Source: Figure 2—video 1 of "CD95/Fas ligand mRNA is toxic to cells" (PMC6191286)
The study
The authors put the coding sequence of CD95L (Fas ligand, which binds the receptor CD95/Fas), or mutated versions of it, into human cancer cell lines with a lentivirus, and follow how the cells behave over days.

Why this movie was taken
It is the empty-vector control for a companion movie of the same cells given the CD95L virus. The cells are HeyA8, a human ovarian cancer line, clone #11, in which CD95 has been knocked out by CRISPR/Cas9. They were infected with pLenti, an empty lentiviral vector carrying RFP and puromycin resistance; infected cells were selected with puromycin. Single panel, grey phase-contrast images, no fluorescence shown. The paper's live imaging used an IncuCyte ZOOM with a 10x objective. Field 1.70 x 1.27 mm; scale bar 300 µm. The printed clock runs from day 1, 16:00 to day 6, 20:00 (124 h); its zero point is not stated. About 29 distinct images, so roughly 4 h apart (inferred).

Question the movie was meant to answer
How do the number, shape and appearance of these cells change, if at all, over several days after infection with the control virus?

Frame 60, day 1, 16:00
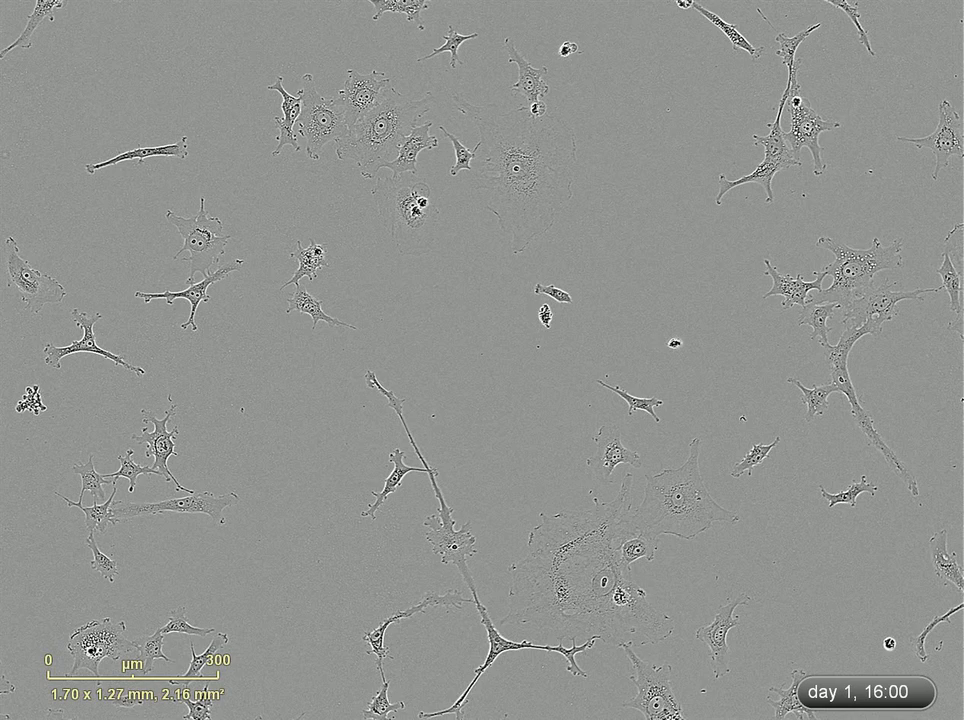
These are HeyA8 ovarian cancer cells, adherent cells that pull themselves out on the plastic with actin-driven protrusions and integrin adhesions, and round up briefly to divide. Normally CD95L binding to CD95 recruits FADD and caspase-8 and can trigger apoptosis, but this clone has lost the receptor, so any toxicity of the CD95L virus in the companion movie should not depend on that route. Here the lentivirus delivers only RFP and puromycin resistance, so this population shows what infection, integration and drug selection do by themselves.

Over the first 40 h of the printed clock, about forty mostly compact cells have spread and become roughly sixty. Their compact start suggests recent plating. They now form spindles and stars with thin processes, leaving ample free surface. One strand several hundred micrometres long holds at least two nuclei, so it is probably elongated cells aligned end to end. A few cells are giant, thin and flat, with large nuclei and prominent nucleoli. Some were already broad within the first hours, so they did not arise only later in culture; they may be polyploid. A few compact, refractile or fragmented bodies are probably dead cells. Whether the survivors keep cycling will be shown by cell number.

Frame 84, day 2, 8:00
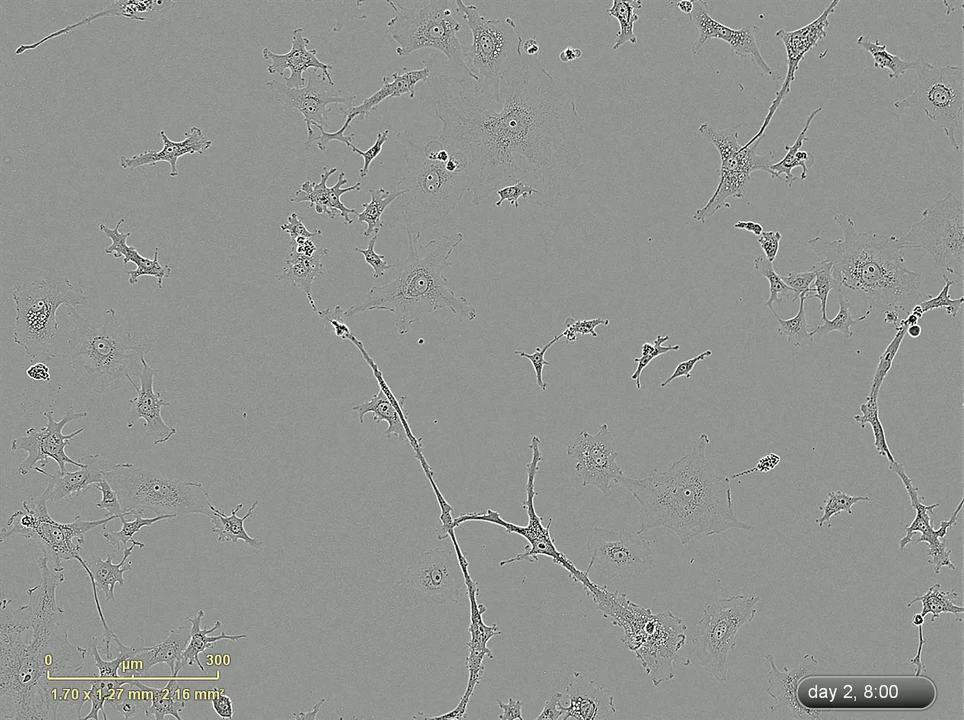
The cells spent these 16 hours crawling and reshaping, with a modest gain in number, from about 60 to about 75 attached cells. Many small star-shaped cells have moved or changed their branching, which needs continual actin protrusion, adhesion turnover and myosin-driven retraction. Division probably supplies part of the gain: right of centre, one star-shaped cell draws in to a compact body at day 2, 0:00, and 4 h later two spread cells flank that place and then separate, leaving a small round body of unknown origin. A tight group of small cells beside the large flat cell at the right may include other daughters, though migration could also gather them.

The giant cells have not behaved alike. Two keep their broad, thin shape in nearly the same place, with no sign of division. The largest, low in the centre, polarises step by step: it extends a narrow tail, its lamella shrinks from one side, and by day 2, 8:00 it is a thick granular column with branched arms, as expected when myosin contraction outpaces spreading.

Refractile, fragmented bodies remain few, so control infection is causing no widespread death. Slow net growth could reflect recovery from selection or low density.

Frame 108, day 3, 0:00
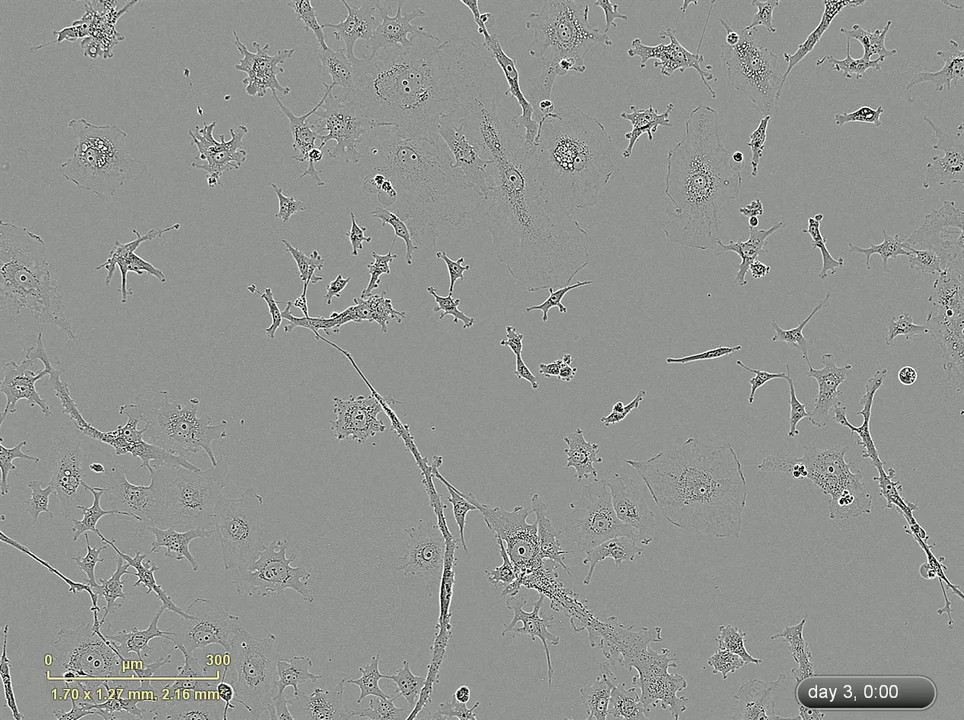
The population is now proliferating: attached cells have risen from about 75 to about 120, many of them small and star-shaped, while refractile bodies remain few. Immigration could add some, but one flat cell beside the right-of-centre giant is replaced within about 4 hours by two smaller cells still joined by a thin bridge, which strongly suggests division. The daughters then separate and respread. Vector infection and selection therefore leave many cells able to cycle. Rounding alone is weaker evidence, since one round, granular cell near the right edge stays round through the whole 16 hours, too long for a normal mitosis, and is probably arrested or dying.

That giant again neither moves far nor divides. The large granular cell beside the central strand withdraws its arm, spreads a thin lamella, then narrows again, so its shape reflects reversible actin remodelling.

The central strand transiently parts and rejoins, as expected if it is made of elongated cells aligned end to end.

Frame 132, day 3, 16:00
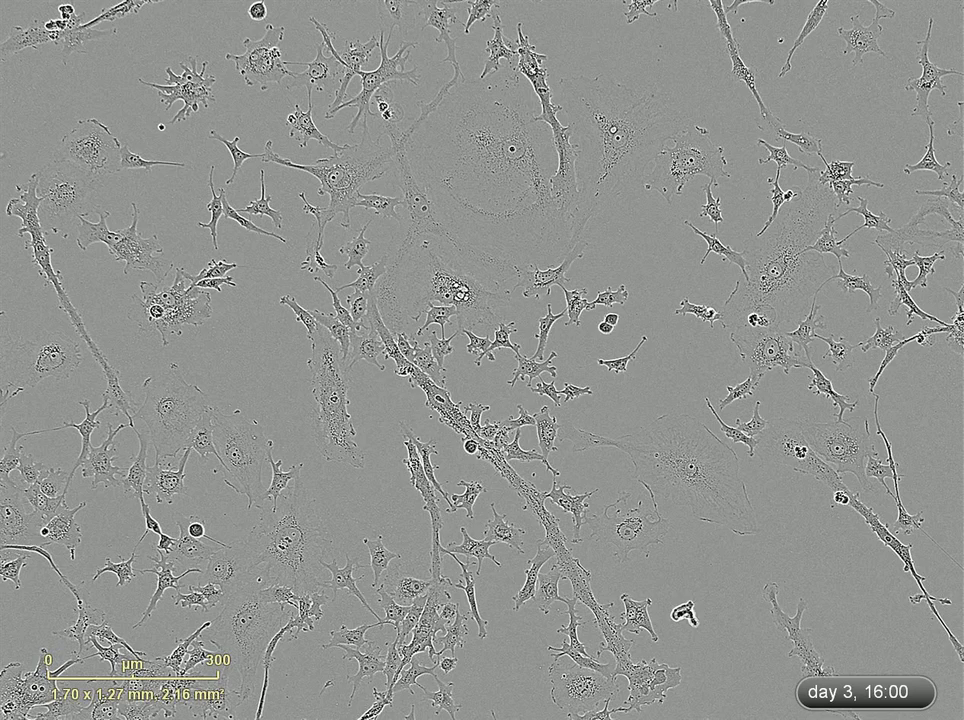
The population is in sustained growth, with attached cells rising from about 120 to roughly 185, a pace near one doubling per day. Most of the gain is small star-shaped cells, often in neighbouring pairs and groups, filling formerly bare plastic in the centre. Division probably drives this, since the whole field gets denser, though migration adds to local crowding. A tight round pair above centre could be finishing cytokinesis, but could also be dying. Few refractile bodies accumulate, so death is not keeping pace with division.

The large granular cell polarises and migrates. Its front advances along the central strand's side while its nucleus moves some 300 µm and its tail stays attached, leaving it stretched over about 800 µm. Actin-driven extension is probably outpacing adhesion release at the rear. The strand meanwhile withdraws its upper end.

The right-of-centre giant still does not divide, but draws out a long arm toward the centre. A flat cell above the granular cell carries bright vacuoles beside its nucleus that swell by day 3, 12:00, then shrink; these may be endolysosomes, macropinosomes or engulfed debris, and this cell stays attached.

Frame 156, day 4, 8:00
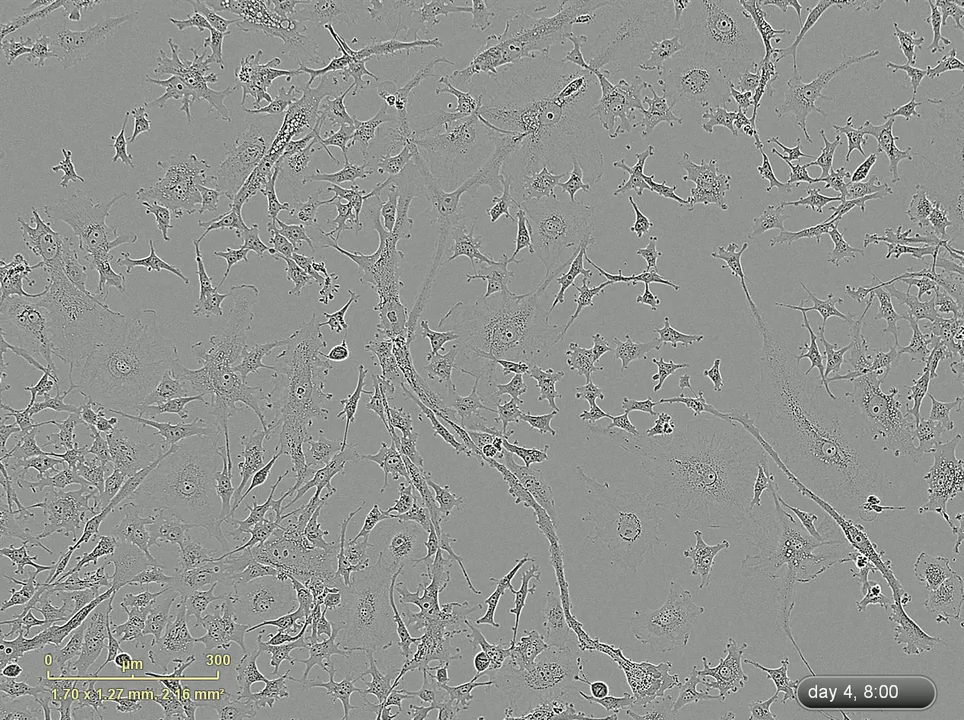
The population is still expanding quickly, from about 185 attached cells to roughly 300 by estimate, again a pace near one doubling per day. Division is now the likely driver: round, smooth cells appear among the spread ones and are gone from those positions at the next image about 4 h later, as expected for mitotic rounding, and near the central strand one compact pair is linked by a narrow bridge, probably in late cytokinesis. At day 4, 4:00 a sphere about 35 µm wide stands at the lower left where a broad flat cell lay; 4 h later only spread cells occupy the place, so a larger cell may also have divided. Few refractile bodies build up, so death still lags far behind.

Growth is uneven. Cells at the lower left now touch and overlap, many elongated alongside neighbours, while the lower right stays open around the right-of-centre giant, which again does not divide. The giant at upper centre loses the ring of granules in its broad lamella within about 4 h; its granules and new vesicles gather in a band beside its nucleus. Two cells near the upper left hold coarse vacuoles. Control vector thus leaves small, fast-cycling cells to outnumber the persistent giants, whose share falls largely by dilution.

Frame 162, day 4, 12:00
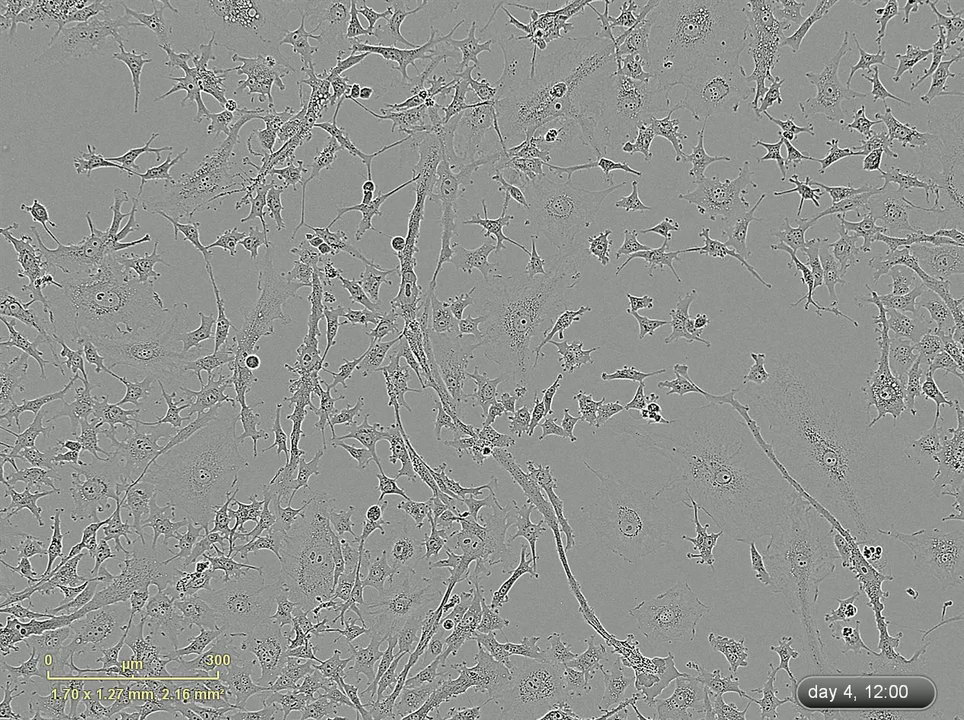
The population keeps cycling without a rise in death. The smooth round cell left of the central strand and two near the bottom edge are gone from their places, while new ones appear beside the strand and at the left. That turnover within 4 h fits brief mitotic rounding. Paired round bodies above and left of the strand are probably daughters near the end of cytokinesis, though a tight trio below them could equally be dying. Growth over one interval is too small to count reliably.

Large cells meanwhile change shape without dividing. The granular strand cell withdraws its side arm, narrows, and extends about 100 µm upward, while its nucleus follows only about 50 µm. To its left, a broad flat cell appears to draw in its lamella and become a narrow column. Both changes probably combine myosin contraction with polarised actin growth. The right-of-centre giant stays spread and undivided. Fragmented bodies persist near it but remain few.

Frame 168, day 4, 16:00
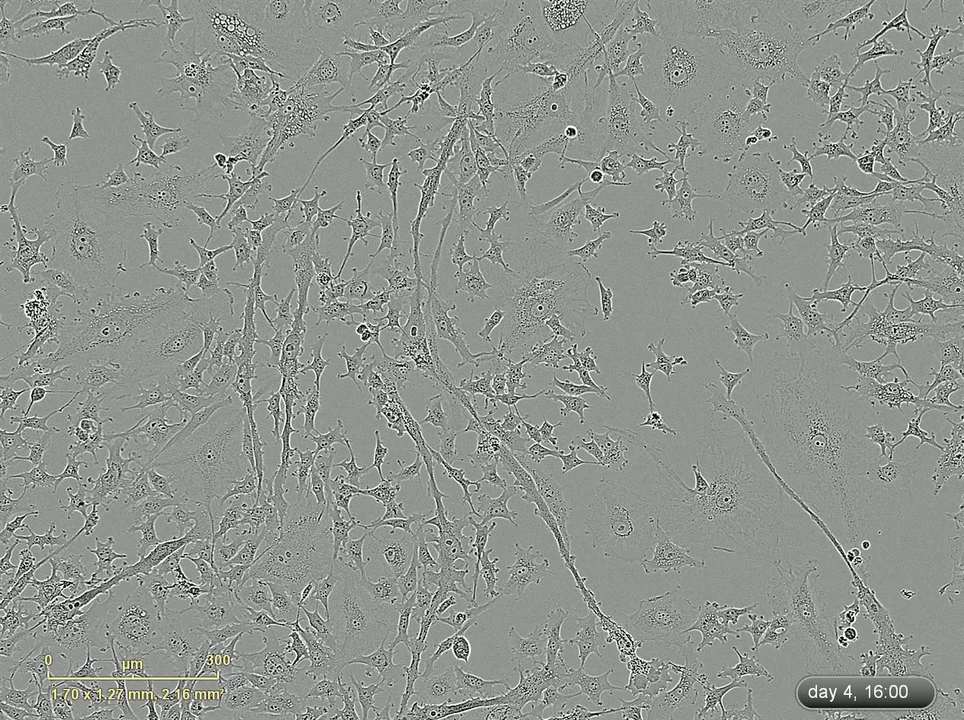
The small cells are still cycling, and the respreading now supports division for two of the earlier round pairs. The pairs above and left of the central strand are gone, with small spread cells close to where they sat, although crawling makes exact matches uncertain. Fresh smooth round cells near the upper centre are probably entering mitosis.

The large cells mainly reshape. The granular strand cell's nucleus reverses, moving about 70 µm back down, while the strand above stays extended, so nuclear position is not locked to the leading end. A broad flat cell farther left contracts into a narrow column, and the long strand at the lower right withdraws its upper end by roughly 60-70 µm, probably by myosin contraction and adhesion release. The right-of-centre giant remains undivided.

Two large cells near the top edge, toward the left, still hold the coarse vacuoles they carried earlier, but one has spread from a narrow column into a broad, flat shape with its vacuoles around the nucleus. These are perhaps swollen endolysosomes or macropinosomes, and they do not prevent spreading. A blebbed, fragmented body at the left is probably dying. Such damage remains rare.

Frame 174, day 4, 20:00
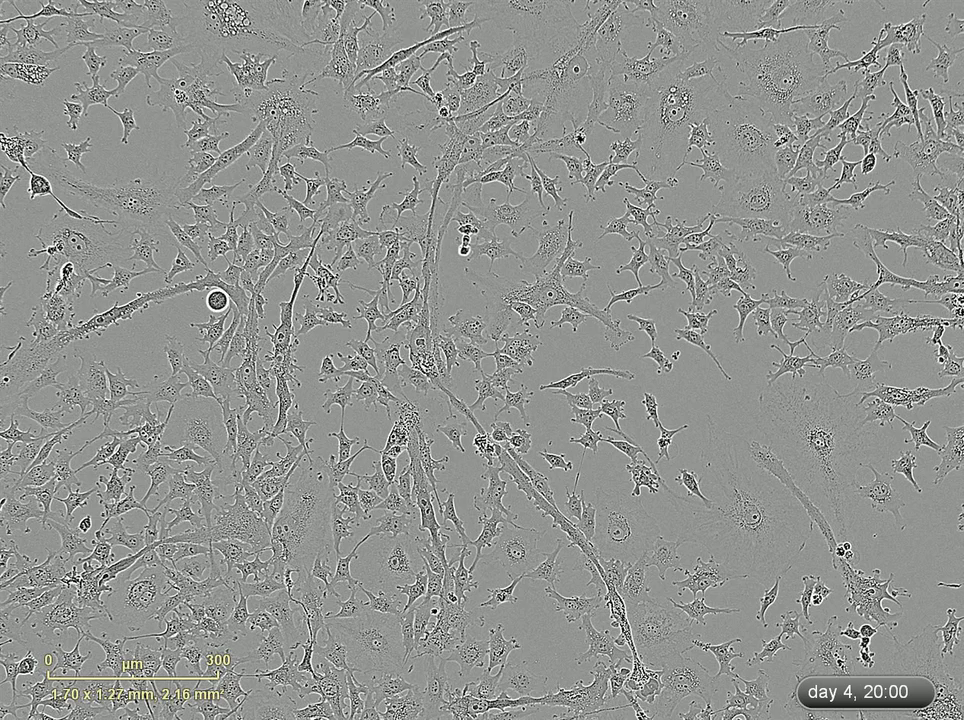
A large flat cell may now be trying to divide. A smooth, round, phase-bright cell about 35-40 µm across has appeared at the left, beside ground that two broad flat cells covered 4 h earlier. Mitotic rounding, in which cortical myosin and osmotic pressure pull a cell into a sphere, would explain it, and the size suggests a polyploid cell. Detachment before death is the alternative, so respreading or two daughters is the test.

Other large cells contract without rounding. The other of the two flat cells is probably the one now drawn into a long column, leaving bare plastic, and a flat cell in the centre withdraws its lamella into a few arms. The lower-right strand retracts its upper end another 100 µm or so, faster than before. The right-of-centre giant stays spread and undivided, though its nucleus has shifted some 60 µm.

Small cells keep filling gaps, and clustered refractile bodies remain few, so death still lags behind growth.

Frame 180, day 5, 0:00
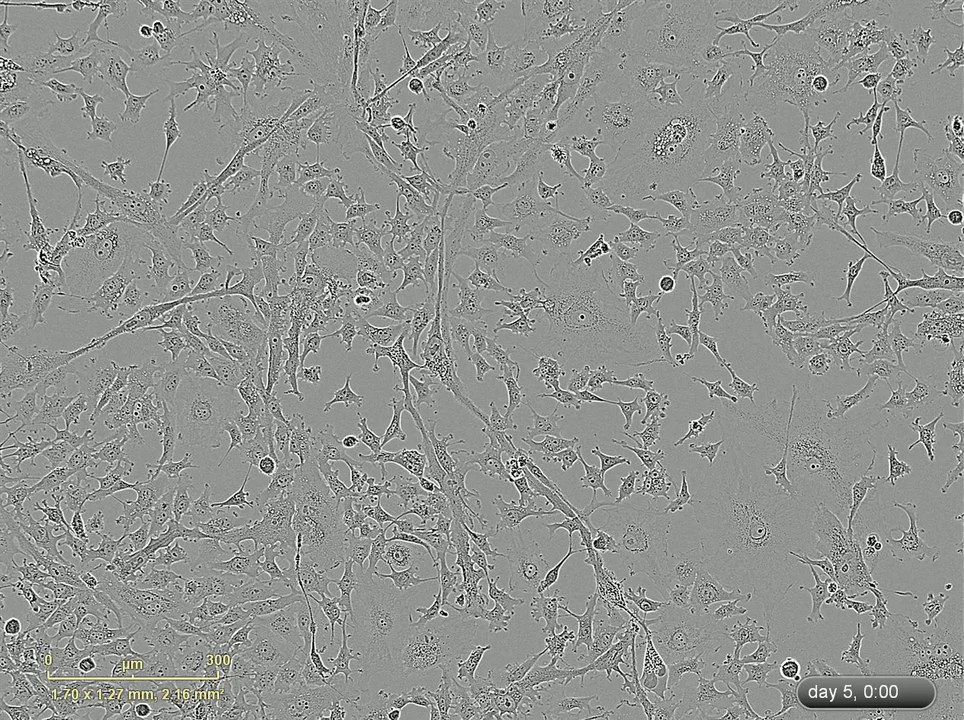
The large round cell at the left probably completed a division. It is gone from its place, and two thin cells with separate granular nuclei lie spread just below, among small neighbours. Respreading argues against death, and the paired nuclei suggest cytokinesis of a large, perhaps polyploid cell, although one binucleate cell or migration in from the side remains possible. If so, at least some large cells can still divide, so dilution by small cells is not the whole story. The right-of-centre giant again does not.

Roughly ten compact round cells are now scattered through the field, most at new positions, which fits continued mitotic entry. A few granular ones could be dying.

Contraction also proves reversible: the central flat cell that had drawn into arms spreads a broad lamella again, probably by renewed actin polymerisation. The lower-right strand has withdrawn its remaining upper arm, probably into the broad granular cell at its base.

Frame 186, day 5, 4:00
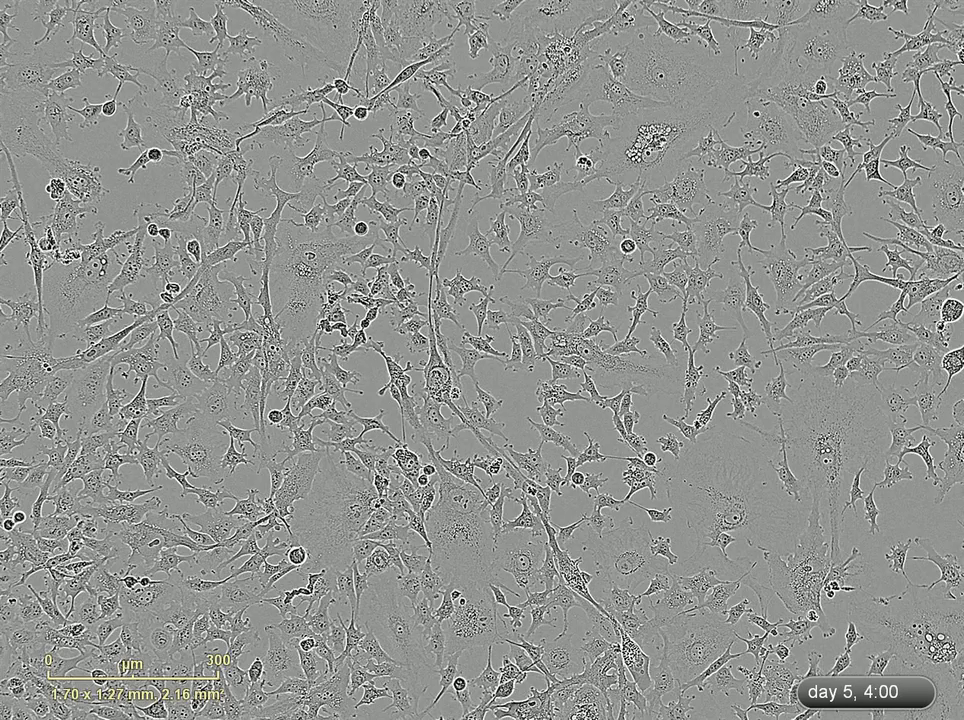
The small cells are still dividing and filling the remaining gaps. The bare patch left of the central strand has partly closed as star-shaped cells move in, and several tight pairs of smooth round cells appear at the left and beside the strand, as expected late in cytokinesis.

Large cells meanwhile spread instead of contracting. Left of the strand, a narrow granular cell is replaced by a thin lamella well over 100 µm wide, probably the same cell flattening by actin growth. The strand's lower left branch also gives way to a broad flat cell, leaving the star-shaped cell above with only a fine tail. The right-of-centre giant stays spread and undivided.

Some cells look stressed. Large vacuoles are conspicuous in the upper giant and in a lower-right cell, two big cells at the right edge have rounded, and small cells left of the strand look dark and shrunken. Whether these are dividing, transiently contracting or dying is unresolved, but widespread detachment is absent.

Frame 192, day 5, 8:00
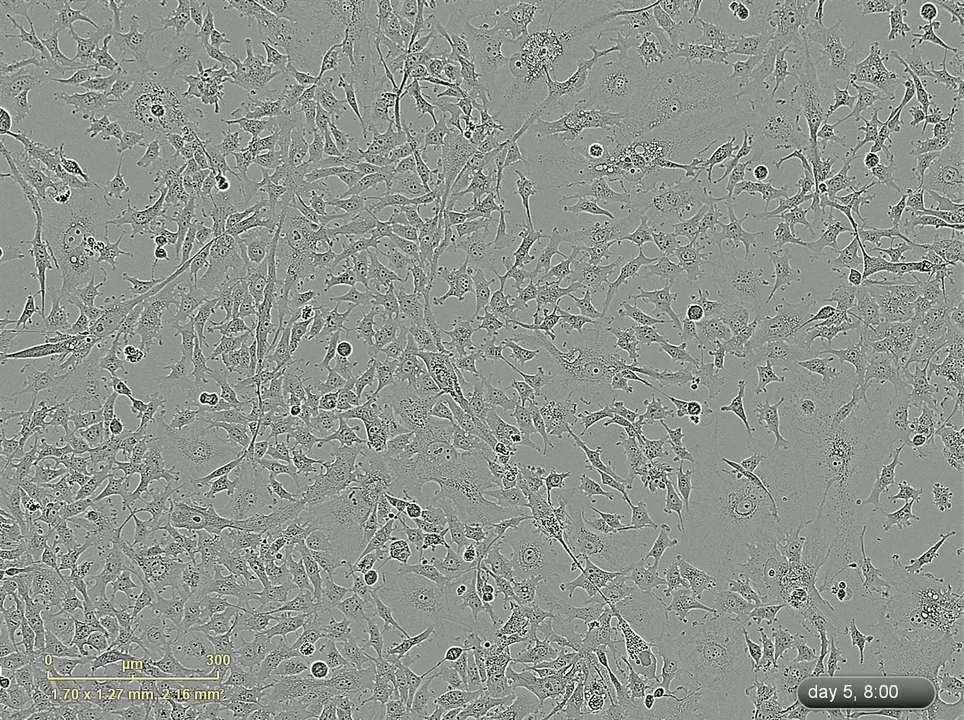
The population keeps growing, and the cells left of the central strand that looked dark and shrunken probably recovered. That patch is now filled by well-spread small cells with clear nuclei and no matching cluster of debris, so transient contraction fits better than mass death, though neighbours crawling in could also have replaced them. A bright dumbbell-shaped cell lower left of the patch is probably pinching in two, caught as its actomyosin ring constricts. A lobed, fragmented body just above it is probably dying, but such bodies remain scattered.

The granular strand cell is losing its extreme polarity: its fine upper tail is gone and its body is now a short, oblique column, as expected if rear adhesions released and myosin pulled the tail in.

The vacuoles are dynamic rather than plainly lethal. The upper giant stretches out with its vacuoles still inside, while those of the lower-right cell look smaller. The two rounded cells at the right edge are gone from their places, fate unknown. The right-of-centre giant remains spread and undivided.

